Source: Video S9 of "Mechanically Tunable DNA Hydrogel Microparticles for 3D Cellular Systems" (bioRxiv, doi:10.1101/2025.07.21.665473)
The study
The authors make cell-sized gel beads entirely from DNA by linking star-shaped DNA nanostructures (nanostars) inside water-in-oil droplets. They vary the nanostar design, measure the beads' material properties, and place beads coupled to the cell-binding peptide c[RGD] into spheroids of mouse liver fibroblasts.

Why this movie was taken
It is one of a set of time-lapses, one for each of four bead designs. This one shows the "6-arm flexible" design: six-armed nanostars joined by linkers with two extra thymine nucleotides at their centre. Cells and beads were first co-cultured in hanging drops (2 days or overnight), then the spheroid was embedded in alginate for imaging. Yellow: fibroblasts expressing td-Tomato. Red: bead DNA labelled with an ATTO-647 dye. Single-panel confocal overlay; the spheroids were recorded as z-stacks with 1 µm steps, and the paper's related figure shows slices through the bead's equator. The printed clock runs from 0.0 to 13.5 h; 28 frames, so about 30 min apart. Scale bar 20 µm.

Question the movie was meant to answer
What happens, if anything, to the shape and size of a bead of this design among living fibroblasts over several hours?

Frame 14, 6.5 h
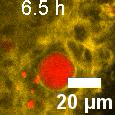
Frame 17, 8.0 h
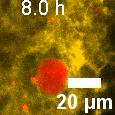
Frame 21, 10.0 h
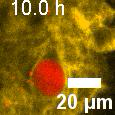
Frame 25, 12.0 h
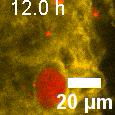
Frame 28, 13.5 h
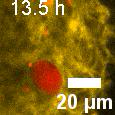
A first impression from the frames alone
Delayed, non-recovering ovalisation of a bead that stayed round for 6.5 h. Seen: the ATTO-647 profile is round at about 21 µm up to 6.5 h. It narrows from 7.0 h, is clearly oval by 9.0-9.5 h and ends at about 22 by 16 µm (ratio about 1.4), while cell contacts around it keep changing. Known: no planar slice through a sphere is oval, so defocus alone cannot produce this. Inference: the delay and persistence fit slowly building tissue stress, viscoelastic creep or plastic rearrangement of nanostar bonds, rather than elastic indentation by one cell. A bead that was already oval and then tipped is the main alternative.

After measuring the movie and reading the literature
Gel bead turns oval after six round hours
One DNA gel bead inside a ball of fibroblasts stayed round for about six hours and then flattened into an oval by the end of filming, a change the authors already show and plot, and the movie cannot tell whether it is permanent.

What cannot be tested comes first. The movie has one bead, one plane per time and no unloading, so neither the cause of the shape change nor its permanence can be shown from it.

The change itself is real in this bead (1 of 1). Over the first 6.5 h its short-to-long axis ratio averages 0.96, at about 21 x 20 µm; over the last three frames it averages 0.72, at about 23 x 16 µm. Five threshold variants give the same late ratio, 0.71-0.73, and the authors' panels, without a bar over the bead, show the same oval. A plane through a sphere, at any depth, would be round. There is no early upward trend, and a hinge places the onset at 6.0 h, range 4.5 to 7.25 h. A smooth curve fits nearly as well, so the late acceleration is firm but a sudden switch is not.

The likely reason is mundane. Contractile tissue squeezes a soft bead, and this one lies near the spheroid margin with its long axis roughly parallel to it, as soft beads near the edge of fibroblast spheroids are known to do. By the same fit, the stiffer bead in Video S10 goes from 0.93 to 0.90, with single frames at 0.82: clearly less oval, but not unchanged. None of the three other deformation movies opened repeats the round-then-oval course; the 4-arm bead shrinks and fluctuates, and the 3-arm bead is irregular from the start. The journal version says free beads stay undeformed and 6-arm flexible beads elongate further in 3D by 9 h, which makes tipping of a pre-flattened bead an unlikely general account. For this bead the axis lengths are only mild evidence against tipping.

The first reader's tissue-stress option is well supported; its creep or plastic option is not. 'Non-recovering' means only that the bead was still oval when filming ended under continuing load. There was a partial rebound at 10 to 11.5 h. The design is mainly elastic at 0.1-20 Hz, with hours untested. Late area and brightness also fall, so exact end sizes are less secure.

The source already contains the finding. Figure 4B shows this bead, and Figure 4C plots five such beads falling to about 0.78. Their mean declines gradually, so the delay is shown for this bead alone. The nearest paper opened is the journal version; what remains is whether the bead springs back when the cells are lysed.

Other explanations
1) Creep or plastic bond rearrangement as a substantial contributor (about 20%; overlaps with the main account). The needed test, unloading the bead, cannot be run here. For: hours-long course, not round again by 13.5 h. Against: predominantly elastic at 0.1-20 Hz, and a partial rebound at 10-11.5 h. The hour scale is untested. 2) A pre-flattened bead tipping into view (about 8%). The needed test, a 3D fit of this bead, cannot be run. An oblate bead first seen face-on should keep its long axis near 21 µm; it reads 22.5-24.0 µm in five of six frames 22-27, but 21.0 in frame 23 and 21.6 in frame 28, so this is only mild evidence against. A prolate bead seen end-on is contradicted, because the short axis falls below its early value. 3) Focus or segmentation artefact as sole cause (under 3%): no plane through a sphere is oval, and threshold variants and Figure 4B agree. Some late edges are blurrier (up to 5.6 µm in frame 27), so exact ratios are less certain than the sign. 4) Volume loss: with the hidden axis equal to the long axis, volume is 0.95-0.99 of the start; equal to the short axis, 0.68-0.77. Undecided.

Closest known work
PMC13327248 (opened; nearest): journal version of the source, same experiment and figure, plus 3D elongation at 0 and 9 h and greater deformation near the periphery; what is left is only this bead's delay and whether the strain is permanent. PMC6329783 (opened): soft polyacrylamide beads in fibroblast spheroids elongate along the circumference near the edge over 1-2 days; the deformation pattern is reduced by blebbistatin and beads are spherical after cell lysis; differs in elastic beads and daily time points. PMC5951850 (opened): RGD-alginate microgels compressed by cells, with 3D tractions. PMC5290143, PMC6864055 (search only): polyacrylamide bead sensors in spheroids and zebrafish. PMC10716043 (search only): bulk DNA-crosslinked matrices with tunable relaxation.

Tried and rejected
The first mask fit was pulled off by granules touching the bead (frame 14), so robust fits were used. The half-maximum fit was too noisy for S10 (roundness 0.83-0.99), so S10 was refitted with the S9 method after a closed-mask measure (0.94 early, 0.92 late). A sharp onset was tested against line, step and quadratic; the quadratic nearly matches the hinge, so 'switch' was dropped. Edge width as a focus check was uneven and affected by granules. Tipping was tested by axis lengths only, and volume was bounded, not measured. S6 (static 6-arm stack) was not opened.

